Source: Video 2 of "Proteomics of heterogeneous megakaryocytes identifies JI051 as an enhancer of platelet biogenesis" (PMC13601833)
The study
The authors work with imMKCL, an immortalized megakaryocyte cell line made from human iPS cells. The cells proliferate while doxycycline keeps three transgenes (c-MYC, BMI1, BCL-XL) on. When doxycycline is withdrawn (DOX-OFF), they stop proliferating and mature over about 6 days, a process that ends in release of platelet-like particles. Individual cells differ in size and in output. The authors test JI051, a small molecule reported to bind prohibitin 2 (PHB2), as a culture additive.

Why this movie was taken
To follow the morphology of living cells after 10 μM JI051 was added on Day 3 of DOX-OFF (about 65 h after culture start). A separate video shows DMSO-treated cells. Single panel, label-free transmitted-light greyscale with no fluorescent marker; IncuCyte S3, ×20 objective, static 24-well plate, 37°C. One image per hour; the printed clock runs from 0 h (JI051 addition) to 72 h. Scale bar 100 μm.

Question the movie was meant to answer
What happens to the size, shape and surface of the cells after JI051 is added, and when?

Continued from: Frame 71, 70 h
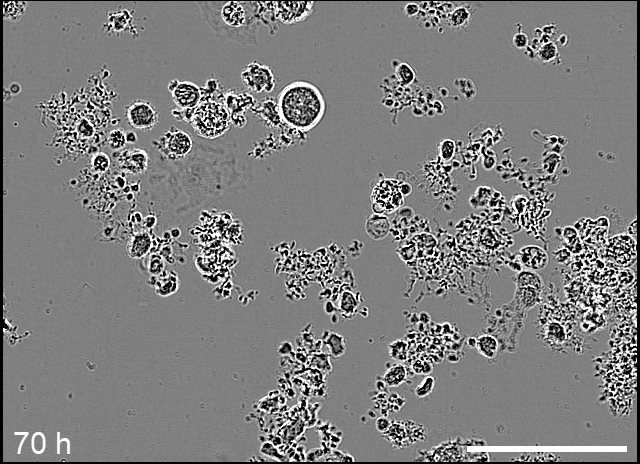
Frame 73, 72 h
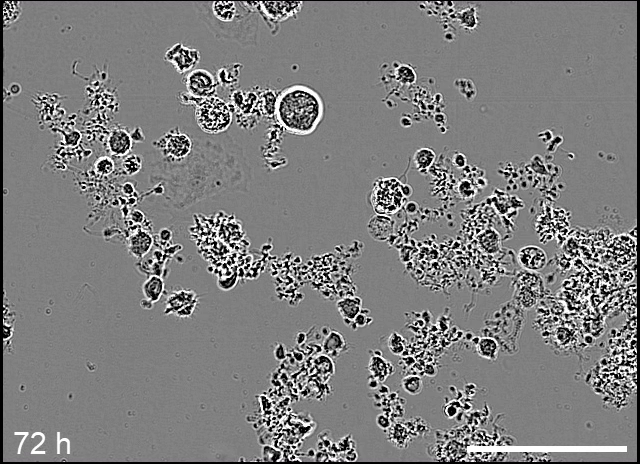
The megakaryocytes end the movie mostly as granular remains that now stick together more than they disperse. The two ragged masses below the left cluster draw into one lump about 35 μm wide by 71 h and meet the neighbouring granule field by 72 h. Adhesion between platelet-like particles or between sticky apoptotic fragments would both do this, so release remains unproven.

Surviving cells still control their cortex. The spiky smooth cell has probably drifted into the left cluster and lost its fringe, so my early-blebbing reading was at most a reversible phase. The largest smooth cell keeps its diameter of about 30 μm, and the thin sheet persists with its nucleus-like centre. A knob-tipped stalk about 15 μm long now projects from the left cluster, a late proplatelet candidate or a retraction fibre.

Over 72 h, I see staggered fragmentation rather than shared swelling or shrinkage. DMSO-treated cells also end partly fragmented, but later, with long thread-like processes and more large round cells. JI051 therefore probably hastens break-up and changes its form, although one field per condition cannot establish the size of that effect.

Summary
ImMKCL megakaryocytes deprived of c-MYC, BMI1 and BCL-XL normally mature and convert cytoplasm and membrane reserve into platelet-like particles, while also losing survival support. Here they started as mixed round cells, roughly 15–35 μm across, smooth or knobby. For about 12 h they mainly remodelled their cortex, pushing knobs out and drawing them in. A few also stretched and rounded up again: one, probably the same cell throughout, was drawn out beyond 60 μm at 8 h and was round at 29 μm by 12 h.

From 12–14 h the behaviours diverged: one followed cell opened into loose granules, while other bodies elongated or branched, up to about 80 μm at 14 h, and then compacted. Break-up continued cell by cell through 23 h and was widespread by 43 h. A few cells probably lysed, forming clear balloons from 29 h. By 61–72 h most of the population was granular remains adhering in fields, with small round bodies among them; a few bounded cells and a thin spread sheet remained. Platelet-like shedding and apoptotic fragmentation could not be separated, and no release was traced.

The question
Largely answered for shape and surface, partly for JI051's role. Intact cells showed no shared swelling or shrinkage: large smooth cells were present at 0 h and 14 h, and one of about 30 μm at 72 h. Footprints widened because cells fragmented. Surfaces went from smooth or knobby (0 h) to loosening and branching (14 h), granules around cores (23 h), broad granule fields (43 h) and mostly remains (72 h), with staggered onset. Staggering alone is no drug effect: untreated imMKCLs also mature asynchronously (PMC12194186).

The DMSO movie starts similarly mixed, then differs. Round, clearly bounded cells per frame, averaged over successive 12-h blocks, were about 9, 6, 4, 4, 2 and 1 with JI051, and 10, 11, 11, 9, 6 and 4 with DMSO, so the fields separate from 12–24 h. Material covers a similar share of both fields at the end, about 30%. DMSO cells include more large round ones at 36–60 h, some exceeding 40 μm, and extend thin threads from about 40 h, over 60 μm long by 46 h; no thin thread of that length was seen with JI051. JI051 thus probably hastens break-up and favours short, knobby fragments over long proplatelets. One field per condition, drift and clustering limit this, and PHB2's role is not visible.

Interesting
1. Rounded bodies about 8–15 μm wide sit within the granule fields at 72 h. One followed oval cell showed how such a body can arise: by 61 h it had become a granule sheet almost 50 μm wide with one compact body about 15 μm across. These could be nuclei with little cytoplasm after platelet shedding, or condensed dying cells; megakaryocytes given a BCL-XL-blocking drug also bleb, shrink and form apoptotic bodies (PMC7843594). Confidence in their presence is high, in their identity low. Nuclear dye, CD41/CD42b and annexin V would separate these.

2. With JI051, elongation and branching start by 8–14 h but reverse within hours, whereas DMSO cells in equally static culture build long threads later. Lack of shear therefore cannot by itself explain the failure to sustain extension; altered microtubule sliding, cortical contraction or early death could. Confidence is low to moderate. Tubulin and myosin imaging at minute intervals in both arms would test it.

3. A few cells form clear balloons (29 h onward; another at the top edge from 46 h), suggesting lytic death alongside fragmentation; necroptotic megakaryocytes are known to swell (PMC7843594). Similar clear-walled vesicles also appear with DMSO from about 40 h, so ballooning is not specific to JI051. Confidence in lysis is moderate. Propidium iodide, a caspase-3/7 reporter and a mitochondrial potential dye, with caspase and necroptosis inhibitors in both arms, would show whether JI051 shifts the balance.

